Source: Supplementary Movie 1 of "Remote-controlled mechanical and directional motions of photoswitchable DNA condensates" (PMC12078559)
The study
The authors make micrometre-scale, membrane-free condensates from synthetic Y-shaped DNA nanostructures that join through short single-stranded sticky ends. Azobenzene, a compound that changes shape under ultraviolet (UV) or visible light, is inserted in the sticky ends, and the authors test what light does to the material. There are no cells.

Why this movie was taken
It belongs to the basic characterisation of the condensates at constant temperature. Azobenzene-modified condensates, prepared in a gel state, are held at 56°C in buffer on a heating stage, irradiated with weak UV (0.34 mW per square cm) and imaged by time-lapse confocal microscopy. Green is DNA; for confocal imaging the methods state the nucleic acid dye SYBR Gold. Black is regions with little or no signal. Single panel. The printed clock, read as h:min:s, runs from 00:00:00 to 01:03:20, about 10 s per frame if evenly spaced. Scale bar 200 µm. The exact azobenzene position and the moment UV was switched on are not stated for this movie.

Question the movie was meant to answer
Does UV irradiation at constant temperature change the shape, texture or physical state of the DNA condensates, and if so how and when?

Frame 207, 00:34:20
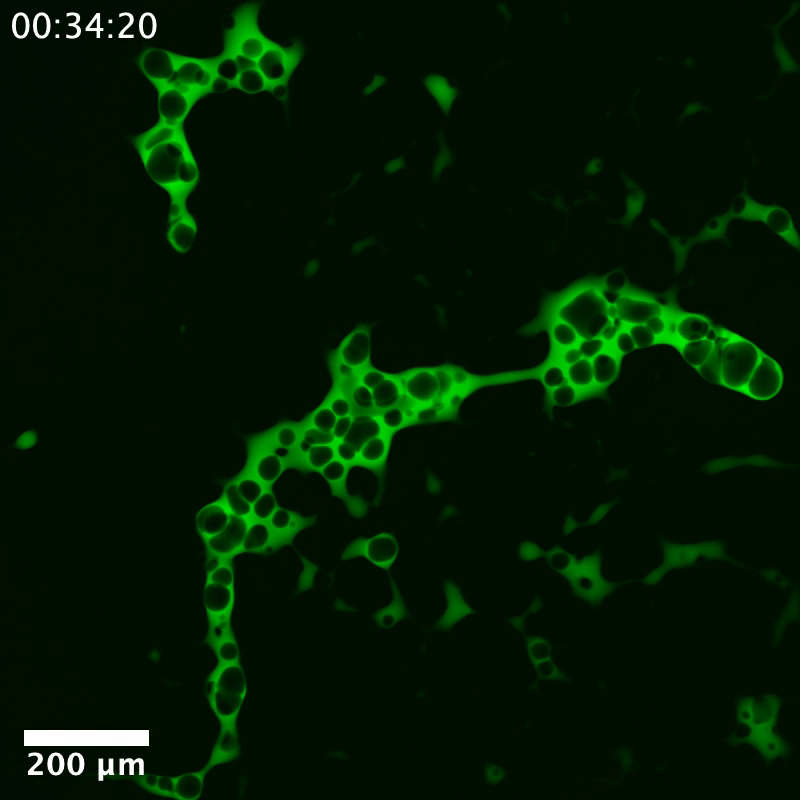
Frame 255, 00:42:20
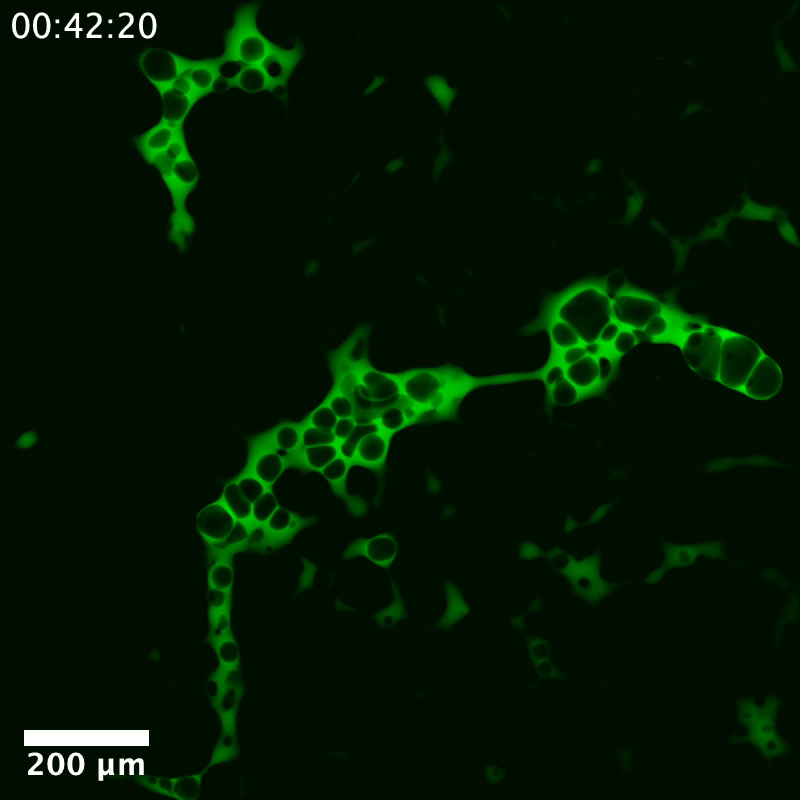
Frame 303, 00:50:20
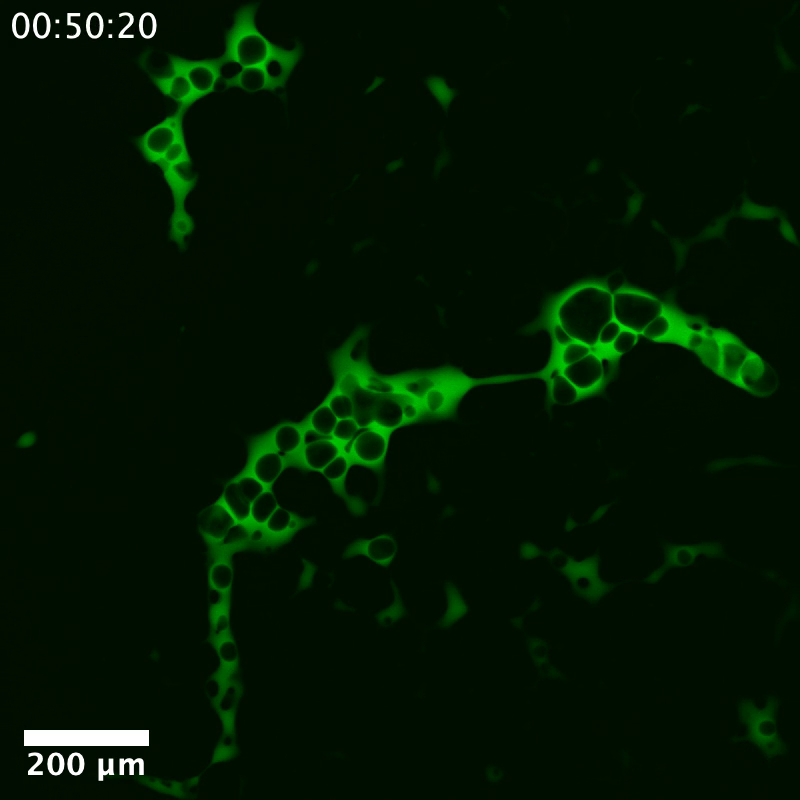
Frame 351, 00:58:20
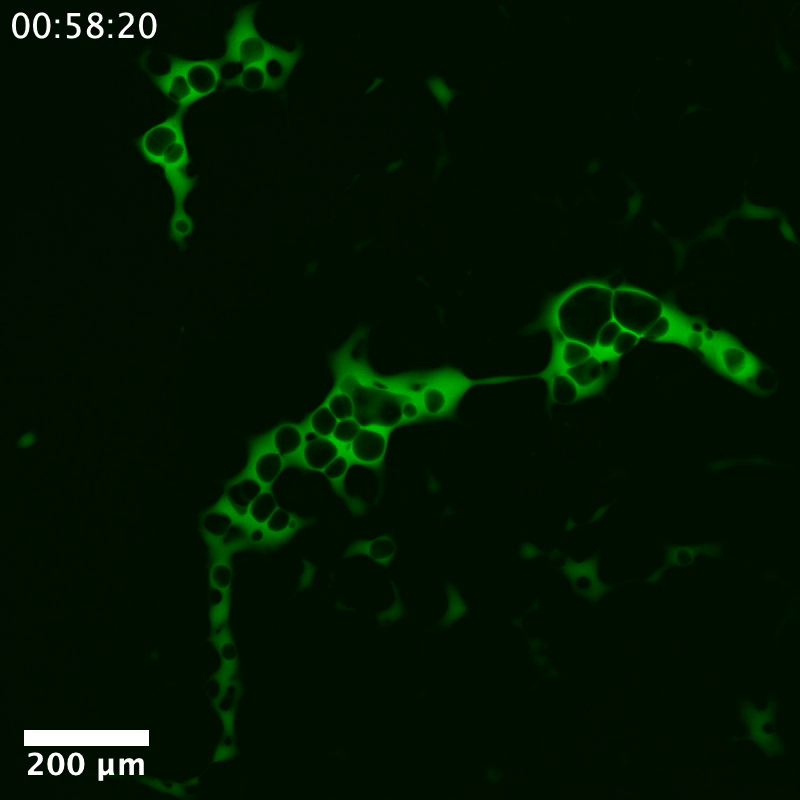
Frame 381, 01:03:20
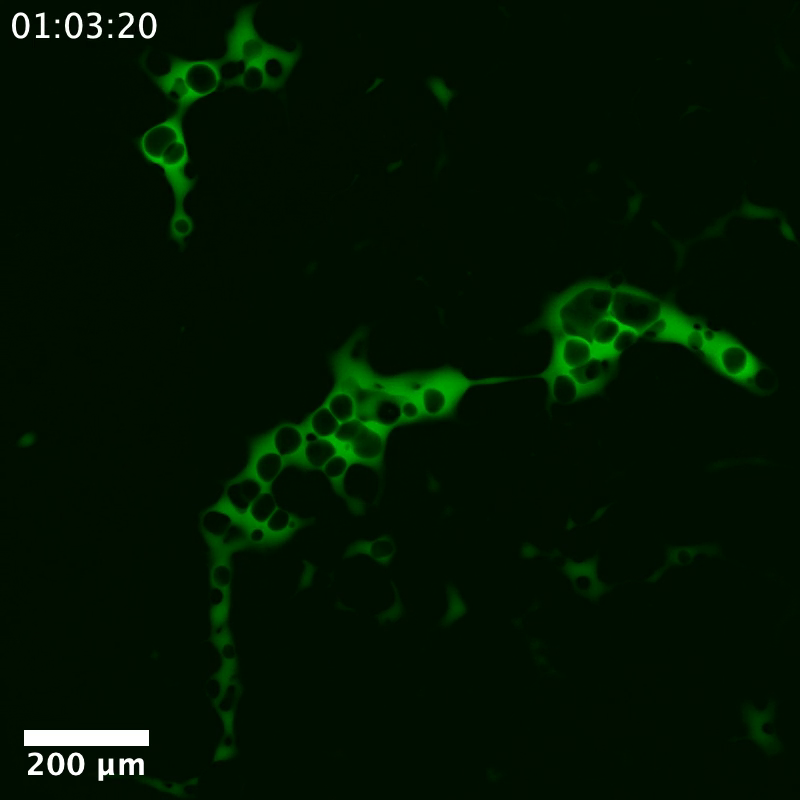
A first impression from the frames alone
Pockets seem to refill where earlier ones drained: repeated inflate-drain-inflate cycles. Seen: the large pocket in the arm is gone by about 39:40 (frame 239). A clear round pocket then reappears in the same arm by about 48:40 (frame 294) and widens to about 50 µm by the end. The end lobe goes from a ring to a solid, ragged tip (about 36:00-47:00), then becomes round again with a small dark centre (about 50:20 onward). The corner of the central network is hazy at about 34:20-39:40, clear at 42:20-47:00, collapsed at 50:20 and partly clear again by 58:20. The band's tip drains by 50:20 and holds a clear round pocket by 01:03:20. Inference: the drive that fills pockets is still active late on, and the DNA reseals after leaking, so each site may act as a relaxation oscillator (slow filling, breach, resealing). The notes describe mainly a one-way drift from foaming to draining. Continued filling fits osmotic supply from freed motifs, or ongoing buffer expulsion, better than a single burst of trapped buffer. A shell that sags into the plane and then lifts out is the main alternative.

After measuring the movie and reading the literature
Some collapsed pockets in melting DNA swell again
In a UV-irradiated DNA material, 2 of 7 pockets examined that shrank or burst later swelled again in the image plane, once each, while the largest pocket said to refill was confused with its neighbour and no repeated cycle was seen.

The tests that would settle this cannot be run here: there is one optical plane, no outside dye and no UV-off movie, and my attempt at a field-wide count gave no output. What follows rests on seven pockets at the sites the first reader named.

As ultraviolet light softens this DNA gel, the network smooths and fills with dark pockets. The first reader proposed that each site fills, leaks, reseals and fills again. Two of seven pockets that shrank or burst do swell again in the plane, once each. None cycles repeatedly.

The headline example mixes up two pockets. In the upper-left arm the large lower pocket fails at frames 207-209 and does not return. The late pocket is its upper neighbour, followed without a gap from about frame 29. That neighbour holds about 1,375 square µm until frame 169, flattens to about 350 by frames 205-207, and swells to about 1,100 by frame 327. It turns at the sample where the lower pocket begins to fail. In the band the tip bursts near frame 291 and falls to background, while the middle compartment drops from about 1,920 to 217 and recovers to 778. There the turn comes about six minutes after the burst, so the close timing holds in one of two cases.

The corner is undecided: after its wall fails, a cavity as dark as the background widens from 15 to 34 µm, either an opened cup or a refilled pocket. In the lobe, a pocket grows 22 µm from the burst one, near where a smaller one was squeezed; new or refilled cannot be told.

I favour neighbour coupling: a flattened but closed pocket rounds up and grows again. Movement of tilted pockets through the focal plane is nearly as likely. Evidence for continued filling elsewhere is split: one reference pocket grows late, another shrinks from 399 to 248. Pressure, leakage, resealing and osmotic drive are inference.

Fig. 2 and the searched text of the paper, supplement and review file report smoothing, rounding and cavities in the starting gel, not this. Supplementary Fig. 7, a schematic, was read only as text. Four other movies show no comparable pockets. Repeated vacuole growth and popping is already known in enzyme-cut DNA droplets, at 2-32 nm/s; the 6-16 nm/s here falls in that range. What remains new is the light-softened, enzyme-free setting and a possible link between neighbours.

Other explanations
1. Pockets move through a fixed focal plane as DNA sags or rearranges, with no rise in volume (about 40%). For: hazy caps and overlapping outlines show walls above and below the plane; tissue-like silhouettes shrink and dim; the clearing of the interior relative to the rim is also what moving to a pocket's equator would give. Against: centroids steady; slit-to-round change; arm turn coincides with neighbour failure. Not excluded without z-stacks.
2. Relaxation oscillator, each site filling, breaching, resealing and refilling by osmotic supply (about 5%). For: radius growth 6-16 nm/s lies in the 2-32 nm/s range of enzyme-driven DNA vacuoles, a weak match. Against: 0 of 7 repeat; arm lower, arm right and band tip do not clearly refill.
3. Mistaken identity alone (about 5%): true for the 60 µm arm pocket and for the band tip, but does not explain the in-plane regrowth of arm upper and band middle.
4. New nucleation rather than refill in the lobe: open.
5. Drift or spliced/duplicated frames: rejected.

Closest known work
PMC10275875 (opened in passages), Saleh et al. 2023: DNA nanostar droplets digested by restriction enzymes show multiple cycles of vacuole growth and popping over tens of minutes, radius linear at 2-32 nm/s (mean 17), attributed to osmotic pressure of fragments. Same: DNA liquid, dilute pockets, slow near-linear growth, popping. Differs: enzymes, isolated droplets, truly repeated cycles. What is left as new here is only the setting (UV-softened azobenzene DNA foam, no enzyme) and a possible neighbour coupling, seen clearly in timing in 1 of 2 cases. PMC13680278 (abstract only): long-lived vacuoles in RNA droplets. PMC12078559: source, opened.

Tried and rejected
Refill of the 60 µm arm pocket: rejected by tracking both pockets. Refill of the band tip: not supported, site near background, although one tracker run followed a very faint outline. Drift and splices: rejected. Field-wide search for dark-bright-dark sites: no output, so it supports nothing. Arm silhouette area swung implausibly (7,444, 5,256, 7,299 µm2 over f189-213) because hole filling failed; not used. First kymograph call failed, redone. Upper lobe pocket tracking failed.

